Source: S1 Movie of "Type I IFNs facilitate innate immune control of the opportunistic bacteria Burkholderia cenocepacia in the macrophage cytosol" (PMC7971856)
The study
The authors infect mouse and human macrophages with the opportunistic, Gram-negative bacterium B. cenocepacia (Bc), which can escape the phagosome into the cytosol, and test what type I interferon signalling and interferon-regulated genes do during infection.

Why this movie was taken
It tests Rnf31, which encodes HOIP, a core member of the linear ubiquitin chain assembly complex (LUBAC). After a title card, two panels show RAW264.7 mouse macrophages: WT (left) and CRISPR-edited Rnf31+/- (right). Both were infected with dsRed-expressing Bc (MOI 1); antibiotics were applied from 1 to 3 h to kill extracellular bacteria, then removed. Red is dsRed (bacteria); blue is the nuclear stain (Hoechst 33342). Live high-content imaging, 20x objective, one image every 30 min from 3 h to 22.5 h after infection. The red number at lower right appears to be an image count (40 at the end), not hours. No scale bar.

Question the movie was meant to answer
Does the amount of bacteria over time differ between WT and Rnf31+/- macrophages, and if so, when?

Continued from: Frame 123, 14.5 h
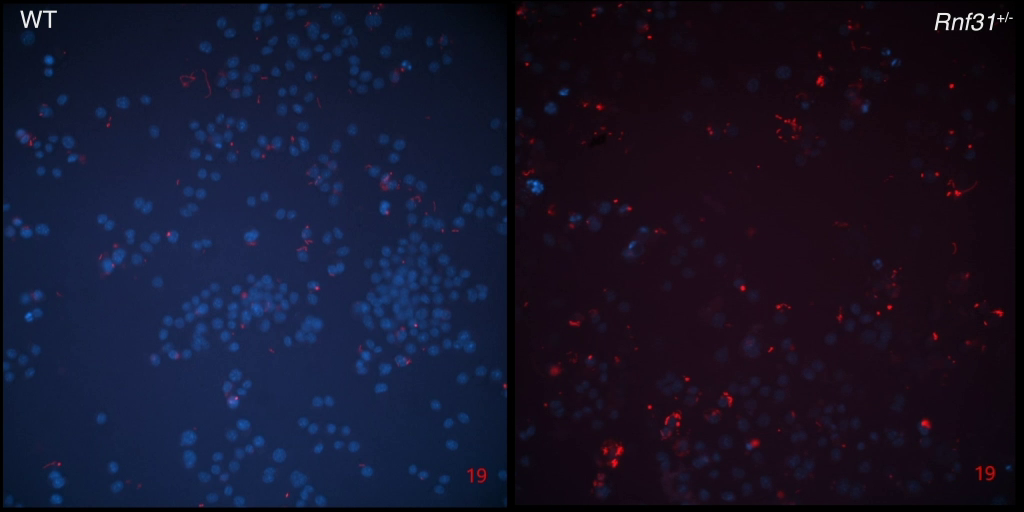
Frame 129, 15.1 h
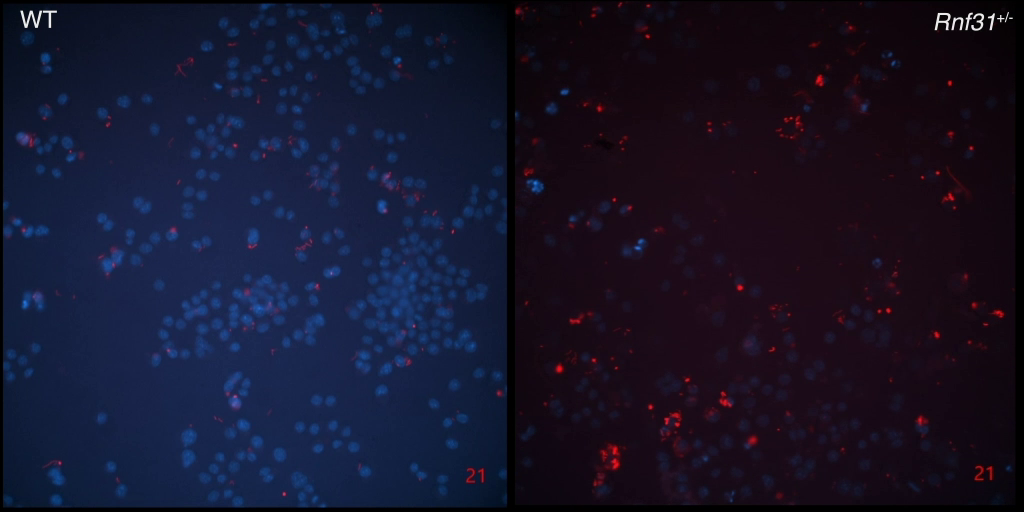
Bacteria are multiplying in both genotypes at about 13 h after infection (image 21), without a population-wide burst. Over this hour dsRed area rises by about a quarter in Rnf31+/- cells and by about a third to a half in WT, so WT is now gaining faster in proportion while Rnf31+/- still adds more in absolute terms. In the heavily infected Rnf31+/- cells near the lower edge, dsRed fills a denser, clumped mass about half again as large, as expected if replication is crowding the cytoplasm. Other foci there have opened into scattered specks, and one hazy focus has sharpened, so redistribution and refocusing explain part of the change. Near the right edge, a long, straight dsRed filament stands out, probably a chain or an undivided bacterium.

In WT, more foci are countable, including a few short rods that have reappeared below the central colony, which supports drift or focus change over killing there. Hazy dsRed now overlaps several WT nuclei, more likely bacteria above or below them than inside.

The multipart Rnf31+/- nucleus has drawn into small, bright, uneven masses rather than relaxing into daughters, which strengthens death by chromatin collapse over division. One cell cannot link that death to reduced HOIP.

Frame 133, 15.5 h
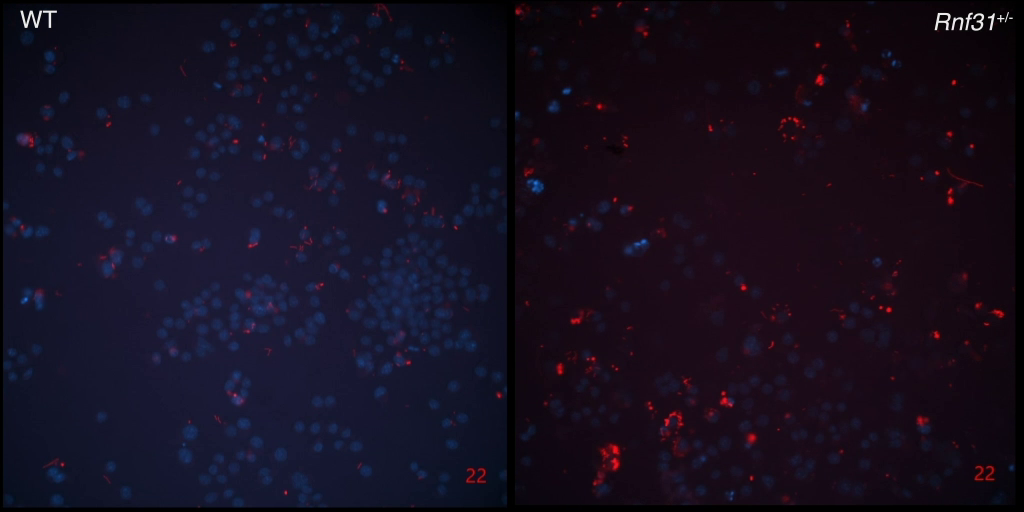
Infected Rnf31+/- macrophages keep filling with bacteria at about 13.5 h after infection (image 22), still without a clear spread to new cells. Near the lower edge, dsRed foci now form a more complete ring around one nucleus, and the neighbouring mass is brighter and more continuous, as expected if slow replication is crowding the cytoplasm. The long filament near the right edge has swung round and bent, so it is not fixed in place, whether it lies inside a cell or outside.

WT dsRed looks stronger, but the Hoechst background fell sharply, so much of this is contrast rather than growth. A zigzag chain between the colonies has separated into individual rods, which could reflect completed bacterial division or simple movement. Left of it, dsRed now rims a small WT nucleus, a local sign of heavier infection or refocusing.

The multipart Rnf31+/- nucleus has become an elongated, lobed cluster rather than scattering further, so death remains likely but unproven.

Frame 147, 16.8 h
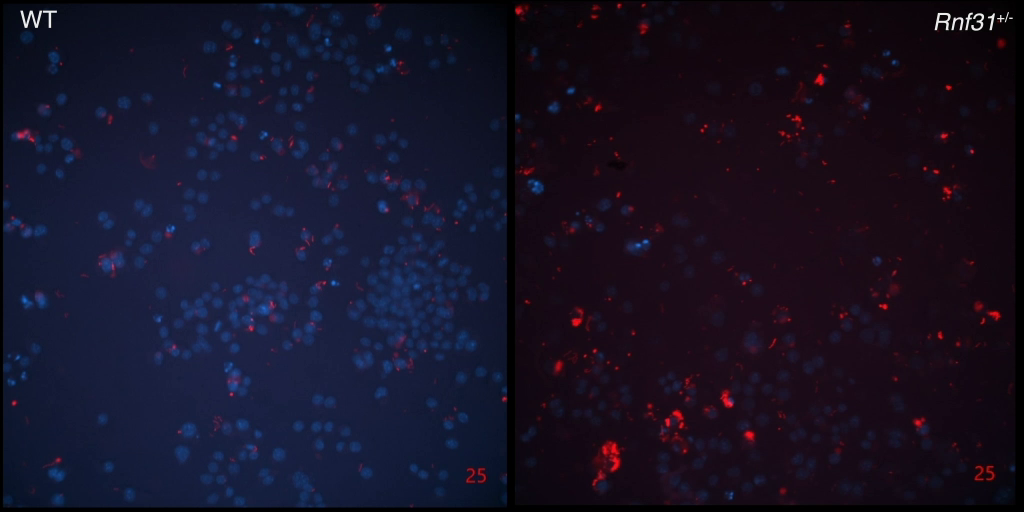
Bacteria are multiplying in both genotypes by about 15 h after infection (image 25): over 1.5 h dsRed area rises by roughly 30% in Rnf31+/- cells and 40% in WT. Rnf31+/- cells still carry the heavier load, nearly threefold. In their most infected cell, near the lower edge, dsRed has become denser and more continuous, consistent with continued replication in a crowded host. More fine specks are scattered among the lower cells, possibly from bacterial release or spread. The upper bacterial ring collapsed into an irregular cluster at image 24, which could mean the host rounded up or died, and the long filament left view by image 25. Just above the heavily infected lower cells, a flower-shaped, multilobed nucleus has broken at image 25 into several round, brighter bodies, probably the simultaneous chromatin condensation of one giant cell as it dies. No bacteria are resolved within it.

WT cells are not sterile: below the central colony, a few rods have become a small tangle with no obvious nucleus beside it, so some growth may be extracellular. Small, intensely Hoechst-bright bodies appeared near infected WT cells, probably condensed chromatin from dying cells, though sharper focus contributes. A new plate-like bar at the central colony suggests WT division continues. The multipart Rnf31+/- nucleus remains compact and bright without daughters.

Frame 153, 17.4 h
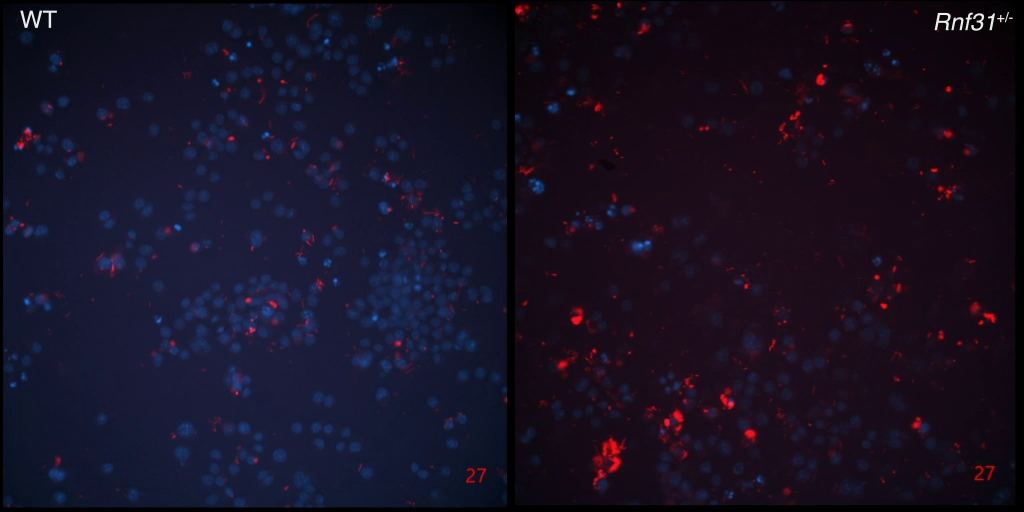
Bacteria are still replicating in both genotypes by about 16 h after infection (image 27), with dsRed area up by about a fifth in Rnf31+/- cells and nearly a third in WT over this hour. Rnf31+/- cells keep the heavier load, now about 2.7-fold. In their most infected cell, near the lower edge, dsRed forms a dense mass with rods now projecting from its rim, as expected if bacteria are outgrowing or spilling from a failing host, though the host membrane is not visible. Toward the right, foci beside faint nuclei have become brighter and more numerous. This gain is local, while the upper cluster has only stretched into a chain.

WT cells also show growth: foci in the central colony are larger, and a compact one has persisted since image 26 at the large colony's edge. The fall in Hoechst background makes this easier to see.

Small Hoechst-bright bodies persist or increase in both genotypes. The rosette of them near heavily infected Rnf31+/- cells comes from the lobes of one multilobed nucleus, which have shrunk, brightened and drawn apart. Apoptotic chromatin condensation is likely, but the similar bodies in WT argue against attributing it to reduced HOIP alone.

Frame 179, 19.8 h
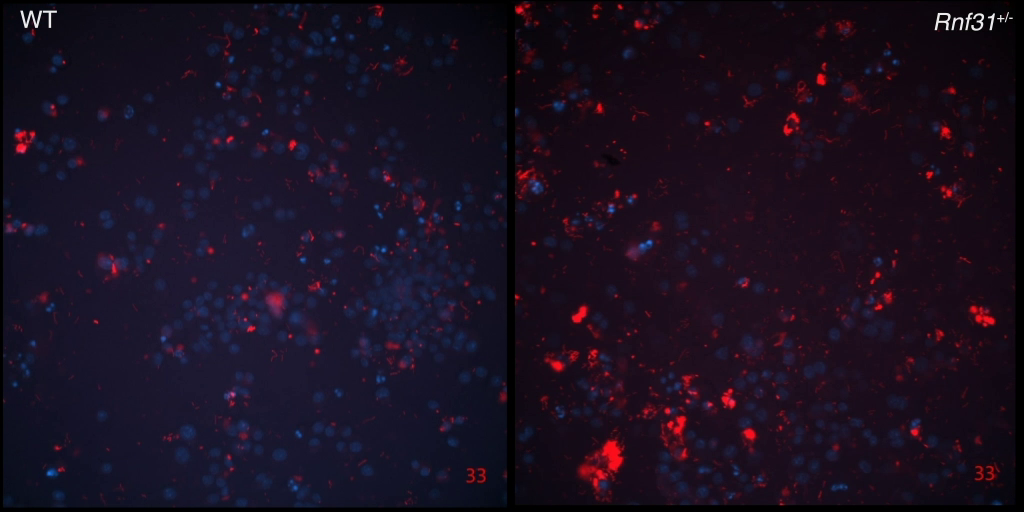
Bacteria are now multiplying and spreading in both genotypes by about 19 h after infection (image 33), and Rnf31+/- cells keep the heavier load. In WT, a compact curved focus in the central colony swelled from about image 30 into a broad, hazy dsRed mass. One host, or a few, is probably packed with bacteria and bulging out of focus, although dsRed leaking from lysed bacteria could add haze. The WT cluster near the left edge also became denser, so WT restriction is failing locally.

Fine rods increasingly occupy spaces without nuclei in both fields, probably bacteria released from dying hosts and growing outside cells now that antibiotics are gone. Falling Hoechst background makes this easier to see in WT, but the gains persist across images.

In Rnf31+/-, the largest mass expanded with a hazy fringe. dsRed now overlaps the persistent multipart nucleus and has begun to spread around the collapsed nucleus at the left edge. Both nuclei condensed many hours earlier, so bacteria are probably colonising dying or dead cells. Over these 3 h dsRed area roughly doubles in both genotypes, about 2.0-fold in Rnf31+/- and 2.2-fold in WT, so the Rnf31+/- excess at this stage reflects earlier growth and a higher start rather than faster growth now.

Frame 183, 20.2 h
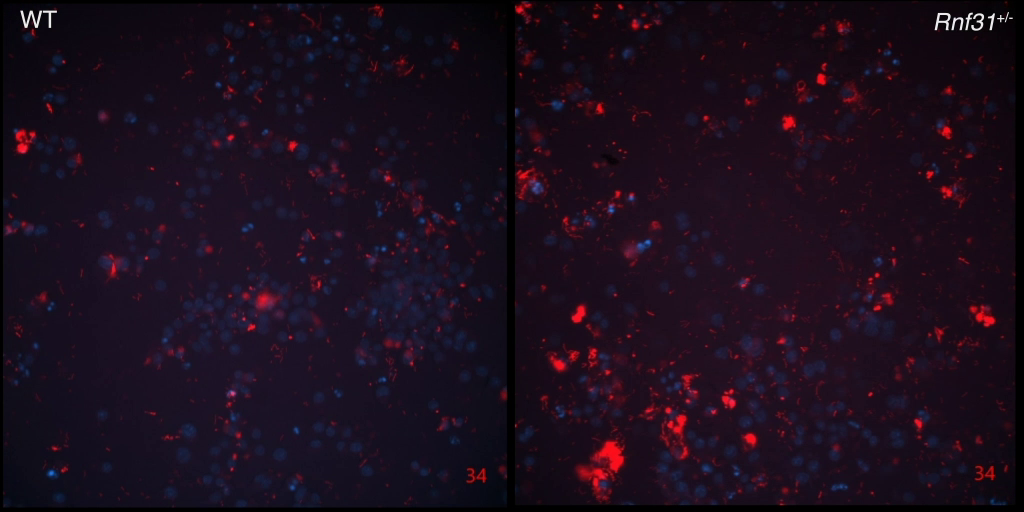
Bacteria keep multiplying in both genotypes at about 19.5 h after infection (image 34). In this 30-min step dsRed area rises by nearly a fifth in Rnf31+/- cells and by a tenth in WT, so the gap widens slightly, to about 2.5-fold. In the WT central colony, the hazy bacterial mass has a brighter core and has shifted slightly, as expected for a packed, rounded host, although partial refocusing would look similar. The small group of rods below that colony, away from any nucleus, has gained a few members, which fits extracellular growth or bacteria drifting in. The WT background turned redder and lost Hoechst haze, so field-wide contrast alone is not evidence of growth.

In Rnf31+/- cells, bacteria have nearly doubled in area around the compact, bright nucleus at the left edge, and they spread around the multipart nucleus too, so long-collapsed hosts are now filling. The open ring of bacteria in the upper field has closed into a compact focus, probably because its host contracted or bacteria rearranged. The largest mass grows by about an eighth. Only about a tenth of it is saturated, so the display hides little of its spread, though it may hide thickening at the core.

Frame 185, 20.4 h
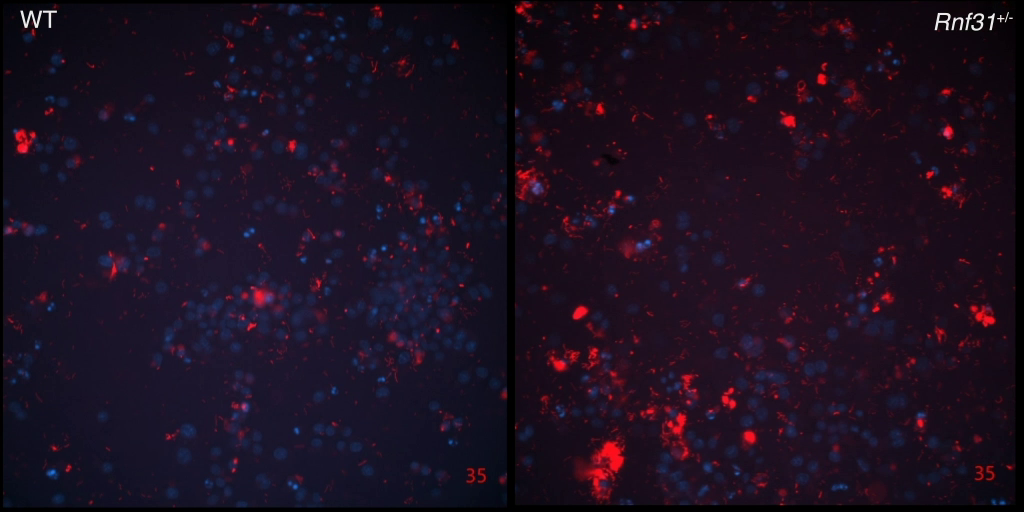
Bacteria keep multiplying in both genotypes over this 30-min step, to about 20 h after infection (image 35): dsRed area rises by about an eighth in each, so the gap holds near 2.5-fold. In the WT central colony, the bacterial mass is brighter and somewhat larger above background, with its haze drawn into a sharper core and a Hoechst-stained nucleus clearer at its edge. The packed bacteria probably shifted within or beside a rounded host, or came closer to focus, while continuing to grow.

Below that colony, several rods now lie beside a compact, Hoechst-bright WT nucleus that dsRed already overlapped. They could be bacteria growing around or released from a dying cell, although movement could also bring them there. Rods in spaces without nuclei remain common and change arrangement, as expected for loose, probably extracellular bacteria.

In Rnf31+/- cells, the fastest gains are around two nuclei that condensed hours ago: dsRed grows by about 40% around the multipart nucleus and 30% around the one at the left edge, as bacteria fill the bodies of cells that are probably already dying or dead. A lobed cluster left of centre has become a smooth, compact body, perhaps because its host rounded up. The largest mass grows only slightly.

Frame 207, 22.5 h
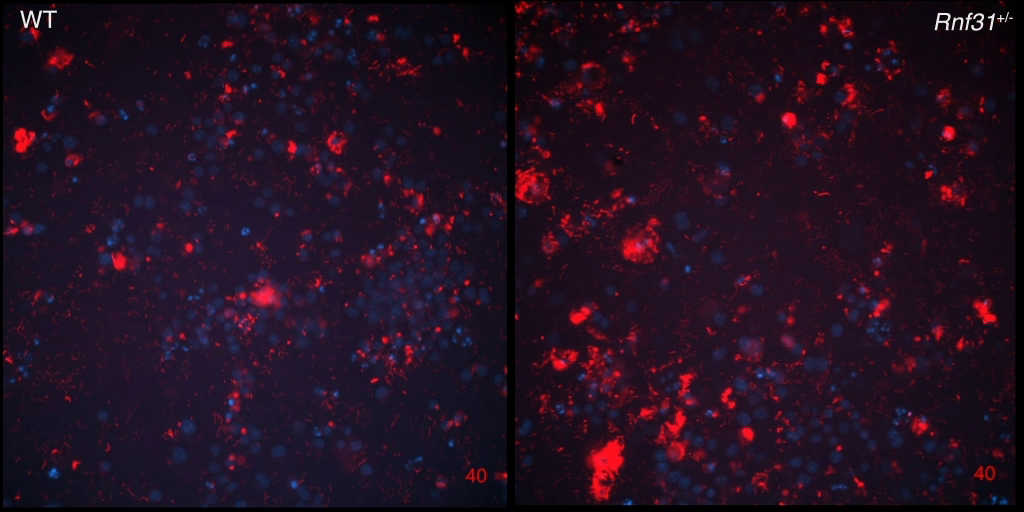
By 22.5 h after infection (image 40), bacteria fill more whole host cells in both genotypes, and Rnf31+/- cells still carry the heavier load. Around the multipart Rnf31+/- nucleus, dsRed spread through a broad, rounded body until it nearly hid the nucleus, and the cell at the left edge filled similarly. Both nuclei were already enlarged in the first image and had collapsed more than 10 h before, so bacteria are probably colonising the remains of giant cells. Fusion by bacteria, known in B. pseudomallei and B. thailandensis (PMC5626464), is not needed to explain them. Another giant Rnf31+/- cell, the one left multilobed by the multipolar mitosis, broke its chromatin into many bright dots at image 37. This looks like apoptosis, and few bacteria are resolved inside it.

WT restriction fails at new sites too: a hazy patch at the upper left became a dense cluster by image 40, and bacteria ringed a nucleus in the upper field. Rods multiplied in nucleus-free spaces in both genotypes, probably partly by extracellular growth. Over these 2.5 h dsRed area rises about 2.4-fold in WT and 1.8-fold in Rnf31+/-.

Overall, Rnf31+/- load was higher from the start. The relative gap was widest at about 8-12 h, at up to nearly fourfold, and narrowed to about twofold as WT caught up. That fits weaker early restriction with reduced HOIP, but the starts were unequal.

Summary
RAW264.7 macrophages take up B. cenocepacia, which can escape into the cytosol. In Salmonella infection, HOIP brings LUBAC to cytosolic bacteria, and the linear ubiquitin it adds recruits NEMO and optineurin (PMC8017197); none of this is visible here. At the start (image 1, 3 h) dsRed foci were sparse, but Rnf31+/- cells already had more than twice the WT dsRed area. Load changed little until about 5.5 h (image 6). It then rose about 3.3-fold in Rnf31+/- by 11 h (image 17), as clusters inside infected cells, against about 2.1-fold in WT. Cells of both genotypes divided, and WT nuclei increased by about a quarter by 11 h, whereas countable Rnf31+/- nuclei did not increase. From about 12 h WT bacteria grew at least as fast in proportion. By 15-16 h (images 25-27) several Rnf31+/- hosts held dense masses, and condensed nuclei had appeared near infected WT cells and in a giant Rnf31+/- cell. From about 17.5 h WT cells also filled locally, and rods spread into nucleus-free spaces in both fields, probably after release from dying hosts. By 22.5 h (image 40) both cultures were heavily infected, Rnf31+/- more so.

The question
Yes, the amounts differ in these fields, most in relative terms in the middle of the movie. Rnf31+/- dsRed area was about 2-3 times WT at 3-6 h (images 1-7), 3.3-3.9 times at about 8-12 h (images 11-18), about 2.5 times at 16-20 h and 1.9 times at 22.5 h. The absolute gap kept widening. A low detection threshold flattens the mid-course peak, but the excess and the late narrowing remain. Between 5.5 and 11 h, dsRed area doubled in about 3 h in Rnf31+/- and 5 h in WT; from 11 to 22.5 h it doubled in about 3.2 h and 2.5 h. Reduced HOIP could therefore weaken early restriction, while late growth, partly extracellular, lets WT catch up. The companion movie of WT and Ifnar1-/- macrophages shows the same kind of mid-course gap that narrows by the end. Saturation is too rare (under 4% of dsRed area) to explain the convergence. Starting loads and cell densities were unequal, and one field of one edited line, without rescue, cannot assign the difference to HOIP. Replicate fields normalised to their own starts are needed.

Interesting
1. A few hosts hold much of the load. Near the lower edge of the Rnf31+/- field, one early infected site held about a sixth of all dsRed at 15-19 h, while many neighbours showed little. Permissive cells, or an early escape event, could seed most growth. The unevenness is clear; its cause is not. Tracking single cells with galectin-3 and ubiquitin reporters would test this.

2. The Rnf31+/- field contains giant cells that fare badly. One enlarged nucleus formed a four-armed mitotic figure at 3.5 h, split into four masses, stayed multilobed and fragmented at 21 h. Two others, enlarged from the first image, collapsed at about 7 and 10 h and filled with bacteria only after 18.5 h. The sequence is clear; whether polyploidy comes from the editing, the clone or HOIP loss is not. Uninfected and rescued Rnf31+/- cells, with membrane and caspase reporters, would separate these. WT is not exempt: one cell held a metaphase plate for at least 2.5 h, then relaxed into a single nucleus, probably by mitotic slippage.

3. Some bacteria form long strands, such as the curved one near the top of the WT field at 11 h (image 17) and the filament near the right edge of Rnf31+/- at 13-14.5 h. Residual antibiotic or host stress might block bacterial division, though chains of rods are possible. Confidence is moderate for elongation and low for cause. Higher-magnification septum imaging, with and without antibiotic, would test it.

